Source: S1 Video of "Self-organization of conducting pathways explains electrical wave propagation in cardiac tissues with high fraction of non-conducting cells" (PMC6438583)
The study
The authors grow flat cell layers (monolayers) from neonatal rat ventricular heart muscle cells (cardiomyocytes) mixed with cardiac fibroblasts in different proportions. They record electrical activity optically, and compare it with computer simulations, to study how the share of non-conducting cells affects the spread of excitation.

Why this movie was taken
It is the raw optical mapping recording of one living monolayer with 66% non-conducting cells, 3 to 5 days in culture. Cells are loaded with Fluo-4-AM, a calcium indicator that gets brighter when calcium inside the cell rises, which is used to follow excitation. Single greyscale panel, macro-view fluorescence microscope, 37°C. Samples were stimulated with a platinum point electrode (10 ms pulses, 1 Hz, 5 V); in the paper's map of this sample the stimulation point is at the bottom, presumably in the same orientation as the movie. The camera ran at 68 frames per second; whether every camera frame is kept in this file is not stated. No clock or scale bar is printed. Individual cell types are not labelled.

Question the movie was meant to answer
Does excitation spread through this monolayer after stimulation, and if so, where, by what route and how evenly?

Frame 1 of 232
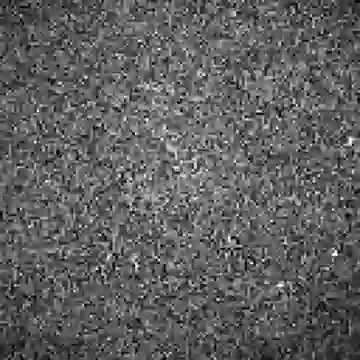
The monolayer is a mixed sheet of neonatal rat ventricular cardiomyocytes and cardiac fibroblasts, with about two thirds of its cells unable to conduct. In a cardiomyocyte, depolarisation opens sodium and then L-type calcium channels. The entering calcium triggers release from the sarcoplasmic reticulum, and Fluo-4 brightens until SERCA and the sodium–calcium exchanger clear the calcium again. Current passing through gap junctions brings the next myocyte to threshold, so excitation travels as a wave. Fibroblasts fire no action potentials; in other cultures they can couple weakly to myocytes and drain current, but here they probably act mostly as obstacles. With so many, a randomly mixed sheet might be expected to break into isolated myocyte islands, so the test is whether a pulse at one edge finds connected myocyte paths across it.

At this moment the sheet shows no recognisable front or broad active region, which fits cells at diastolic calcium or between beats. Fluo-4 signal is low and grainy throughout, slightly higher centrally, probably from uneven illumination. The few bright specks could be dye-rich or calcium-overloaded cells, but pixel noise is strong enough that neither cell types nor a weak transient can be resolved from this single frame.

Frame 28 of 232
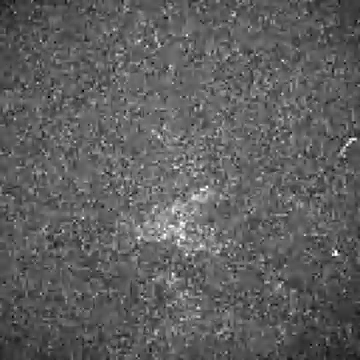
Excitation has started at two separate places. Near the stimulated edge, Fluo-4 rises weakly in one small patch by about frames 8–12 and in two larger patches by 15–17, as expected if the electrode captures myocytes there. From frame 16–17 a spot in the lower middle also lights, well away from these patches. It stays small to about frame 21, then recruits neighbours on every side, growing into a ragged cluster with a tongue angled away from the edge. The tissue between the two sources stays dark to about frame 26, so the cluster most likely fired from its own local focus; fast conduction along a strand too thin to see cannot be excluded. In other neonatal rat cultures, spontaneous beats arise at restricted and sometimes multiple sites (PMC4452796), and coupled myofibroblasts provoke ectopic activity (PMC5081362).

By frames 27–28 a patchy strand climbs from the edge patches toward the cluster. The cluster's dim gaps and lobes suit current that passes only where myocytes touch.

One small group nearer the lower right, already bright in the first frames, dims by about frame 20 without spreading. This is probably calcium clearance after an earlier local firing, so the sheet was not uniformly at rest at the start.

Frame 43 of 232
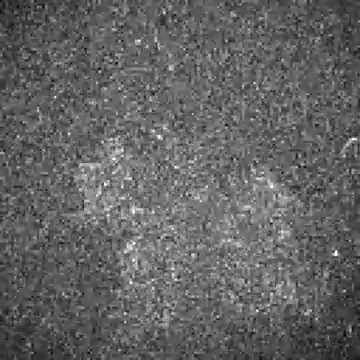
Excitation has left its first cluster and split into two branches, so this mostly non-conducting sheet still contains connected myocyte paths. Fluo-4 rises across the right side first, then climbs that flank as a curved, patchy front. On the left, activity lingers at a small bright group for several frames before breaking out farther from the stimulated edge. Such a pause would fit a narrow myocyte bridge slowly charging a larger group beyond it, though that is a guess.

The original tongue does not advance and fades, leaving little activity between the branches; too few coupled myocytes, or local block, could explain this. The cluster itself dims over about 15 frames (0.22 s if none were dropped) as SERCA and the exchanger probably clear its calcium, so the signal is now strongest toward the flanks.

The two sources have also merged. The lower strand kept climbing from the stimulated edge while the cluster spread back toward it, and they met near frame 30 between the two. The edge pulse therefore does enter the sheet by this path, but it arrived after the cluster had already fired, so the branches probably owe their start mainly to the central focus. Nearer the edge, a sharp border on the left side of the active area stays uncrossed.

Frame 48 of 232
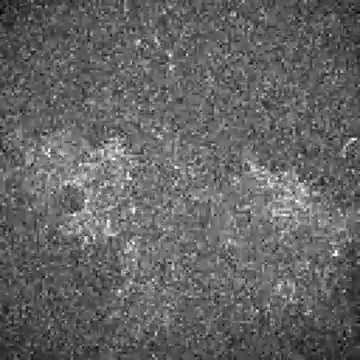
Excitation in the left branch is now going around an obstacle. Myocytes fire in two arms, one on the side farther from the stimulated edge and one on the nearer side, while the patch between them stays dim as Fluo-4 rises around it. That patch is probably fibroblast-rich or poorly coupled; local block of excitable myocytes would look the same. The outward spread is uneven: the group barely widens for two frames, then a separate-looking patch lights farther left and fills in over the next two. A thin myocyte bridge firing a larger group could do this, though video compression may exaggerate the jump.

On the right, the front brightens and extends toward the side edge, but its oblique boundary facing the far part of the sheet hardly advances, suggesting sparse coupling there. Signal behind both branches fades, consistent with calcium clearance. The far part of the sheet shows no clear transient yet, about 0.07 s on if no frames were dropped.

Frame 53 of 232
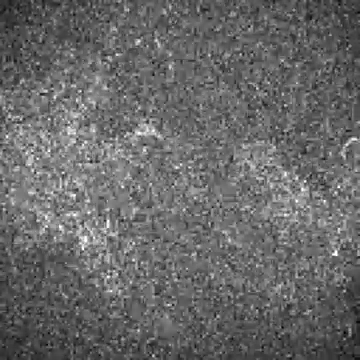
Excitation on the left is now recruiting much of that flank, so its myocytes appear far better connected than those on the right. Fluo-4 rises out to the side edge, climbs toward the far part of the sheet, and also turns back along a patchy strand toward the stimulated edge. The near corner beyond that strand stays dark, through sparse myocytes or local block. The earlier firing groups nearer the centre fade behind the front.

The dim patch I took for an obstacle fills in within about three frames, so it is better read as myocytes firing late, perhaps entered from both arms; compression could exaggerate its edges and delay.

A small group near the middle, beyond the faded tongue, lights up around frame 52. It was probably reached by a side path from the left branch, though slow conduction through the tongue is possible. The right branch creeps only slightly at its tip while its signal weakens, consistent with poor coupling ahead.

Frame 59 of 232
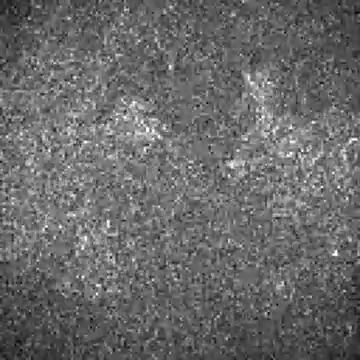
Excitation has now broken out of the right branch, so my earlier reading of poor coupling ahead of it was too strong: the boundary was a delay, not a lasting block. It gives way at two places almost together. At the branch's inner tip, a narrow strand of myocytes raises Fluo-4 and climbs about a fifth of the field toward the far part of the sheet in five or six frames (under 0.1 s if none were dropped). Close to the side edge, myocytes beyond the oblique boundary light from about frames 53–54 and fill in by 56–58, leaving a dim notch between the two breakthroughs. A stall of several frames followed by two exits fits a boundary crossed by only a few myocyte bridges.

A small group on the inner side of this branch also fires around frames 56–57, but the gap facing the middle group stays dim. That middle group holds its size for several frames, then extends away from the stimulated edge.

The left flank fades broadly as calcium is probably cleared, while weak signal enters part of the near corner, suggesting late, sparse conduction rather than complete block there.

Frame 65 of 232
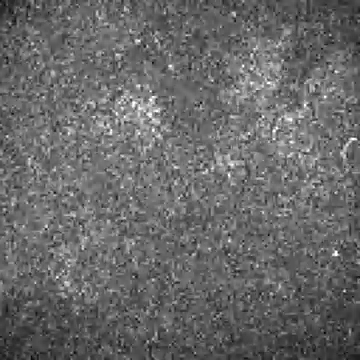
Excitation on the right is now spreading sideways and along the flank, so the leading strand has become a feeder for wider myocyte groups. Fluo-4 rises beyond the strand's tip toward the far edge by about frame 61. The active area there then broadens, partly toward the middle of the sheet, while the strand's narrow base dims as its calcium is probably cleared. The second breakthrough, close to the side edge, also keeps advancing and reaches the far part of the flank weakly around frames 64–65. A dim wedge remains between the two paths, either fibroblast-rich or not yet reached.

The middle group stays bright and gains only a little ground away from the stimulated edge. Persistent brightness need not mean continued firing, because calcium outlasts the upstroke. The gap between it and the right branch is narrowing from the right but stays dim, so the two waves have not visibly met.

On the left, the broad flank keeps fading, while weak activity creeps down the side toward the near-left corner, consistent with sparse conduction.

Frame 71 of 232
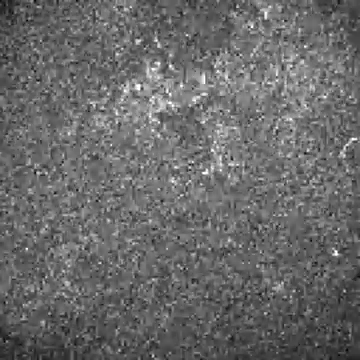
The two waves are now meeting in the far half of the sheet. Myocytes of the right branch spread toward the middle by about frames 68–69, the middle group climbs away from the stimulated edge, and the gap between them brightens from both sides in frames 69–71. Colliding waves normally cancel because each leaves refractory cells behind it, but this signal shows only that the two active areas have joined, and compression may sharpen the join.

The dim wedge on the right fills in by about frame 68, so it held excitable myocytes reached late rather than a lasting fibroblast barrier. Beyond it, a patch at the far edge lights around frames 69–71, so excitation has crossed the sheet.

The small group on the right branch's inner side sends a narrow strand toward the far edge, after holding its size for about ten frames, probably through a weak junction. It also extends toward the faded tongue at about frame 65. A pocket between it and the middle group stays dim.

Near the stimulated edge, the weak left-hand front is still moving: it passes down the side into the corner while the myocytes behind it fade as calcium probably clears.

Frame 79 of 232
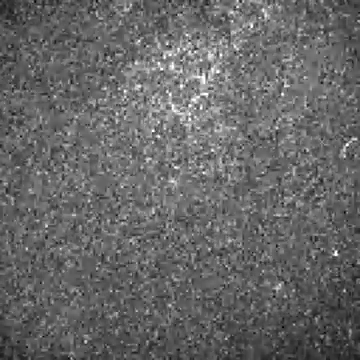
Excitation is now confined to late areas, while most of the monolayer recovers. In the far-middle sheet, the joined active area moves toward the far edge over about eight frames (0.12 s if none were dropped): Fluo-4 rises in myocytes on its far side, while the part closer to the left flank dims. The far-edge patch beyond the right branch stays active but gains little ground.

The dim pocket between the middle group and the inner strand shrinks from about frame 74 and has lost its outline by frame 79. It was therefore probably a late-firing group largely surrounded by earlier activity, although its signal is weak and its fading neighbours also reduce the contrast. Few myocytes there, or poor coupling to them, would explain both delay and weakness.

At the opposite end of the sheet, the weak left-hand wave rounds the near-left corner by about frames 73–77 and turns along the stimulated edge, back in the direction of the first activity. Its small, slow signal fits sparse myocyte paths.

The inner strand and broad right flank fade, consistent with calcium clearance. No activity re-enters recovered tissue, so there is no sign of reentry so far.

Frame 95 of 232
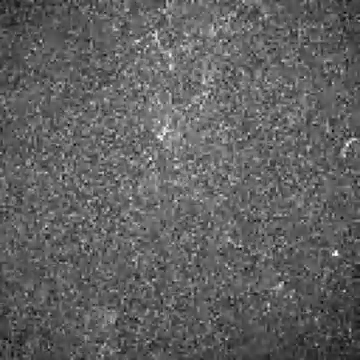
The monolayer is finishing its first wave, although one compact myocyte group near the middle fires very late. Fluo-4 rises there between frames 77 and 82, on the side of the far-middle active area facing the stimulated edge. The group stays bright to about frame 87, then shrinks to a small remnant as SERCA and the exchanger probably clear its calcium. It is probably the last part of the late pocket, entered backward from the area beyond, so my earlier note placed its filling slightly too soon. A second firing of the middle group cannot be excluded, but no circulating wave follows.

The last front is the weak one from the near-left corner. It creeps along the stimulated edge and lights a faint patch left of centre at about frames 85–89, still visible at 95. There it stops at the same sharp border that bounded the first activity from the other side around frame 35. The myocytes across the border fired over 50 frames ago (about 0.75 s if none were dropped) and their calcium is back near baseline, so lingering refractoriness is an unlikely reason for the stop; a row of fibroblasts or uncoupled cells would block in both directions. The excitation has thus come almost full circle without re-entering.

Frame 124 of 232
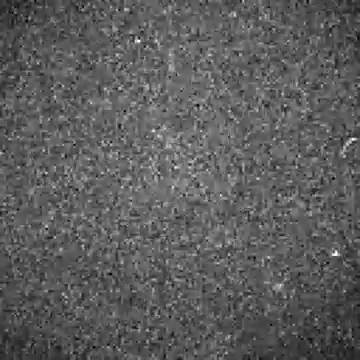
The monolayer has returned to near-diastolic calcium, and the next beat is just beginning at the stimulated edge. The late-firing middle group loses most of its remaining Fluo-4 signal by about frame 105, and the thin far strands follow more slowly, one still faintly visible at frame 119. The faint near-left patch is weaker at 100 and gone by 105, which completes the first wave. SERCA and the exchanger have probably cleared most of the calcium; the few specks left may be dye-rich or slowly clearing cells.

An area of about 2% of the field just beyond the first tongue never showed a clear transient, although it is not dark. Both branches went around it, so it probably holds mostly fibroblasts or uncoupled myocytes.

From about frame 117, weak signal rises at the stimulated edge in the same place as the first edge activity, and it widens slightly by 124. This comes about 110 frames after that activity, 1.6 s if none were dropped, so it does not match 1 Hz at the stated camera rate. The return to the same entry site still favours stimulation over random firing. No central focus has lit this time.

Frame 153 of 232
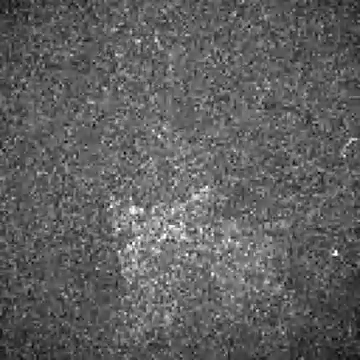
A second excitation wave is climbing from the stimulated edge, and this time the edge is its only visible source. The first edge signal widens into two patches of raised Fluo-4 by about frames 125–128. These hold for roughly ten frames, and then a narrow strand climbs away from the edge at 136–141. It reaches the first beat's cluster only at about 144–146, and the oblique tongue fires just after. On the first beat the cluster fired within about ten frames of the edge and before the strand, whereas now it fires some 28 frames after the edge began. That difference supports a separate central focus on the first beat.

By 153 myocytes fire toward the left, and weaker, patchy signal has spread across the right, but the tongue's tip has not advanced. A stall in the same place on both beats points to poor coupling or sparse myocytes there.

The edge and lower strand repeat after about 110 frames (1.6 s if none were dropped), but the cluster after about 122, because it fired early the first time. A regular edge origin favours the electrode, although a pacemaker near the edge remains possible. Capture of every second pulse would need about 2 s, so it fits only if some frames are missing.

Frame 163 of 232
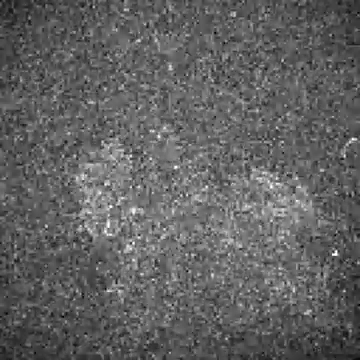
The second wave is splitting into the same two branches as the first, so its route is probably fixed by how the myocytes are connected rather than by leftover refractoriness. Myocytes on the right fire first as a broad, patchy area, whose front then climbs that flank and by frame 163 forms a curved band with a brighter outer rim. A small patch nearer the lower right lights by about frame 158.

On the left, activity again lingers at the small bright group until about frame 156, creeps outward through 161, then fills a much wider area by 163. A repeat of this pause strengthens my guess of a narrow myocyte bridge slowly charging a larger group, which then fires quickly, although compression could exaggerate the jump.

The tongue fades without advancing, and the first cluster and lower strand dim as calcium is probably cleared. The near-left corner remains quiet. This stage comes about 120 frames after its first-wave counterpart, so conduction timing is also roughly preserved.

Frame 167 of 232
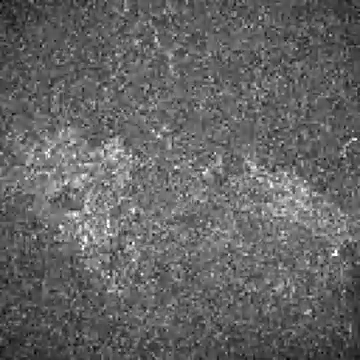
On the left, the second wave is repeating the first wave's two-armed path, so this delay is probably built into how the myocytes are connected. Myocytes fire in an arm farther from the stimulated edge, where a separate-looking patch lights at frame 165 and joins it by 166–167. The nearer arm turns back toward the edge, with weak Fluo-4 signal following by 167. The pocket between them again stays dim. As it fired late last time, it is probably excitable but poorly coupled; compression may sharpen its border.

On the right, the front reaches toward the side edge in about four frames (0.06 s if none were dropped), while its oblique boundary barely advances, again fitting a slow junction.

Between the branches, a small group near the faded tongue brightens weakly by 166–167. It may be the inner-side group seen earlier, firing sooner than before, or late spread through the tongue. The far sheet remains quiet.

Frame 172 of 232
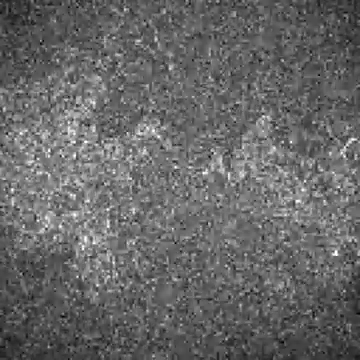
Excitation on the left has broken out of its two arms and recruited most of that flank, 118–119 frames after the same stage of the first beat. The late pocket loses its dim outline by about frames 169–170, again fitting excitable but poorly coupled myocytes. Fluo-4 then rises to the side edge and climbs in a lobe toward the far sheet, while the near-left corner stays dark. The middle group lights at about 170–172 on the same schedule, probably through a side path from the left branch.

The right branch is nearly as faithful: its inner-tip strand starts about 117 frames after its first-wave counterpart, only one or two frames ahead of the left.

The real difference lies in the small group beside it. The end of this group nearest the faded tongue fires first, at about frames 164–167, with a dim gap toward the right branch that closes by 171–172. On the first beat this same end fired last, at about frame 65, after excitation had come from the right branch. The group is therefore crossed in the opposite direction. The tongue has probably passed excitation onward after a delay of about 19 frames (0.28 s), through a junction that failed before. A broader front arriving at the tongue may have supplied more current, but that is a guess.

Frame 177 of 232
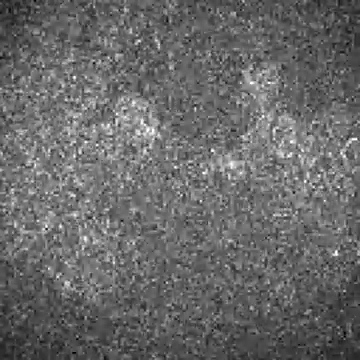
The right branch has broken through its slow junctions and is exciting the far sheet on nearly its first-wave schedule. The inner strand brightens at its tip by frame 173, and a separate-looking patch of myocytes beyond it fires at 174. The two join and the patch widens by 177, as if a thin bridge had charged a larger group, though compression may exaggerate the jump. Close to the side edge, myocytes past the oblique boundary fire from about 171–173, so this boundary again gives way at two places, with a dim notch between. These stages come 117–118 frames after their first-wave matches, against 118–119 on the left. Such a small gain needs no change in the junctions, and the same two exits on both beats point to fixed bridges.

The small inner-side group has joined the right branch, after firing first at its end nearest the tongue. The middle group again holds its size, then expands away from the stimulated edge at 176–177, close to its earlier timing. The left flank fades, probably as calcium clears, while weak firing creeps into the near-left corner, again fitting sparse conduction. The two waves have not met.

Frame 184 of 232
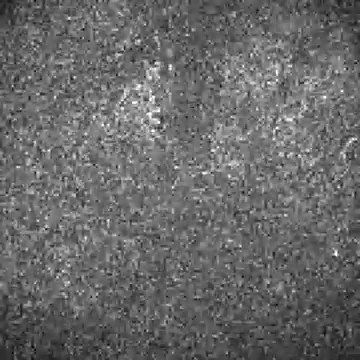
Excitation is spreading through the far right of the sheet from two sides, within about two frames of its first-wave schedule. Myocytes at the inner strand's tip carry it toward the far edge by frames 178–179, then recruit neighbours toward the middle. Along the flank, the side-edge breakthrough moves on: a separate-looking patch fires at about 181 and joins the flank as a band by 184. The dim wedge between these paths narrows and begins to fill, so it again behaves as excitable tissue reached late.

The small inner-side group, after holding its size for over ten frames, extends away from the stimulated edge from about 181, again fitting a slow junction. The middle group sends out a narrow tongue the same way by 182–184, but its border toward the right branch stays sharp. The gap there has not yet fired, so poor coupling or sparse myocytes explains this delay better than refractoriness. The waves have not visibly met.

On the left, a weak front creeps down the side toward the near-left corner, as on the first beat, while the broad flank behind it fades.

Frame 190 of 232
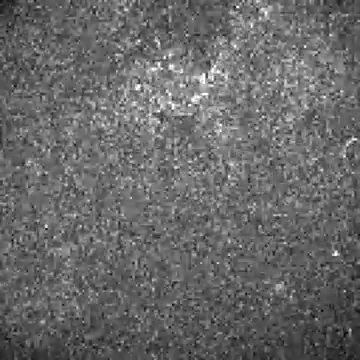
The two waves have now joined across the far-middle gap, so its myocytes are excitable and it was a late zone rather than a barrier. Weak Fluo-4 signal creeps in from the right branch at frame 185 and a faint bridge appears by 186. Most of the gap then fires at 187, too abruptly to tell which side dominated, and compression may exaggerate the jump. The join comes about 116 frames after its first-wave match, against 118–119 for the left flank, so the far sheet has gained only two or three frames.

Excitation also reaches the far edge beyond the right branch at about 183–187, again crossing the whole sheet, and the wedge on the right has lost its dim outline. Closer to the stimulated edge, the pocket below the join stays dim with a sharp border that barely advances by 190, as in the first wave, which points to fixed weak coupling or few myocytes. The far-middle margin beyond the join is still quiet.

On the left, the broad flank keeps fading, while the weak front rounds the near-left corner between about frames 187 and 190, the same late route as before.

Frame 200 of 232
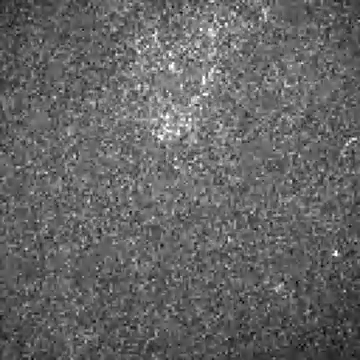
Excitation is reaching the last late pockets of the sheet, ending the second wave much as it ended the first. Below the join, myocytes on the side of the dim pocket nearer the left flank fire by frames 192–193. The remaining dim part then fills by 195, leaving a compact active group that is still bright at 200. It fires where the pocket had just been dark, which supports late first activation, entered backward toward the stimulated edge, and weakens my earlier alternative of a second firing of the middle group. The match is about 113 frames after the first wave, so it is a few frames earlier relative to the join than before.

The far-middle margin stays dim to 193, then fires toward the far edge by 195. Behind it, the joined area and right flank fade, probably as SERCA and the exchanger clear calcium, while a thin oblique strand again stays bright longest.

At the stimulated edge, the weak near-left wave has turned the corner and is moving along the edge toward the sheet's first-firing part, reaching partway by about 199–200. No activity re-enters recovered tissue, so there is still no sign of reentry.

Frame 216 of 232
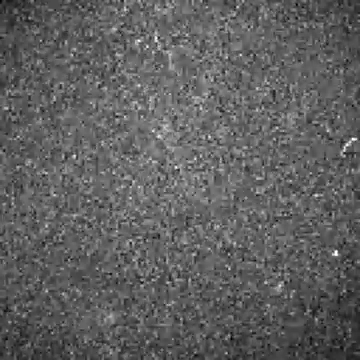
The monolayer is recovering from its second wave, and the slow near-left wave dies out at the same border as before. After rounding the corner, it lights the faint patch near the stimulated edge, left of centre, at about frames 198–205. Fluo-4 there is clearest near 208–211 and has largely faded by 216. It follows continuously from the corner, as its first-beat match did about 114 frames earlier, so neither noise nor a separate captured pulse is needed to explain it.

Again the signal stops at the sharp border without recruiting the myocytes beyond it. Those cells fired at about frame 147, some 55 frames (0.8 s if none were dropped) before the wave arrived, and their calcium has recovered. The border stopped the entering wave from one side and the returning wave from the other on both beats, so a fixed gap in myocyte coupling explains it better than refractoriness. A conducting bridge here could have let the returning wave re-enter.

The late middle group shrinks to a faint remnant by 211, and the far strands dim more slowly, probably as SERCA and the exchanger clear calcium. No signal re-enters the recovered sheet.

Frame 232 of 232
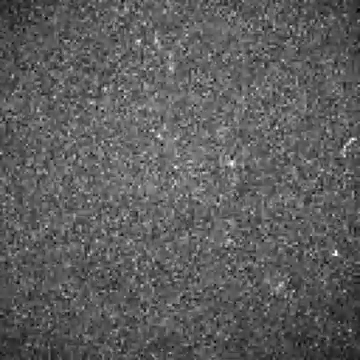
The monolayer is back near diastolic calcium, and no third wave spreads before the recording ends. The last near-left signal is gone by about frames 219–221, and the late middle group and far strands shrink to faint specks.

One tiny spot in the small inner-side group beside the right branch brightens from about frame 225 and persists to 232 without spreading or moving. It is probably one or a few myocytes releasing calcium spontaneously or firing in isolation. The first beat's central focus also began as a small spot that stayed confined for about five frames, so this could be a similar site, here failing to recruit its neighbours. Over the last two frames, weak signal may also be rising at the stimulated edge where both earlier beats began. A third beat would be due there at about this time, but the rise is barely above noise.

Across two beats, excitation crossed this mostly non-conducting sheet by nearly the same branching, uneven route, with timing repeated to within a few frames over most of it. That favours fixed, connected myocyte paths with weak junctions rather than isolated islands. The exceptions were the extra central start on the first beat and the small group crossed in the opposite direction on the second.

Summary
Cardiomyocytes pass excitation through gap junctions, and each firing cell releases calcium that brightens Fluo-4. Fibroblasts do not fire, so current must find connected myocyte paths. Times assume 68 frames per second with none dropped.

Two waves crossed the sheet. The first had two starts: weak activity at the stimulated edge (frames 8–17) and a separate focus in the lower middle (from frame 16, about 0.25 s), which grew into a cluster before the edge activity met it near frame 30. Excitation split into left and right branches around a small area that never fired. The left flank filled by 0.8 s (frame 53), while the right branch paused and then broke out at two places (frames 53–58). The waves joined and reached the far edge near 1.0 s (frames 69–71), and a middle pocket fired near 1.2 s (frames 77–82). A weak wave rounded the near-left corner and died beside the entry region at about 1.3 s (frames 85–95).

The second wave began only at the edge, near 1.75 s (frames 117–124), climbed a narrow strand to the cluster by 2.15 s (frame 146), repeated the branches, crossed by 2.75 s (frames 183–187) and ended near the entry region at about 3.0 s (frames 198–205). Neither wave visibly re-entered recovered tissue.

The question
The movie largely answers the question. Excitation spreads through this mostly non-conducting monolayer and reaches the far edge twice, by a branching route that runs around late or silent areas. Spread is uneven, with pauses and sudden filling of larger groups (frames 29–59 and 149–177), and several apparent obstacles later fire. From the branches onward most regions repeat after 116–119 frames, so the route and its delays are probably fixed by how myocytes are connected.

The link to the stimulus is only partly established. Both waves include activity at the same edge site about 110 frames apart, which favours the electrode, but this is roughly 1.6 s rather than 1 s and no pulse marker is shown. On the first beat the branches probably came mainly from the central focus. Cell types and individual bridges are unresolved.

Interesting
1. On the first beat a central spot fires on its own while the edge activity is still far away; on the second beat the same cluster waits about 28 frames for the edge wave. Spontaneous foci occur in other neonatal rat monolayers (PMC4452796), and coupled myofibroblasts promote ectopic activity (PMC5081362). Confidence that it is separate is fairly high; a hidden fast path is the main alternative. Long recordings with pacing off, using voltage dye, would test it.

2. One small group between the branches is crossed in opposite directions: from the right branch on the first beat (frames 56–65), and from the tongue side on the second (frames 164–173). The tongue's junction may conduct only when a broad front drives it. The reversal is fairly certain, the cause is not. Many paced beats from different sites, before and after mild gap-junction block, would test it.

3. On both beats a slow wave travels around the near-left corner and stops at a sharp border beside tissue that fired over 50 frames earlier. The border blocks from both sides, so a fixed gap in coupling is likely, and it may be what prevents reentry here. Staining the same dish for α-actinin, vimentin and connexin-43 along that border would test it.

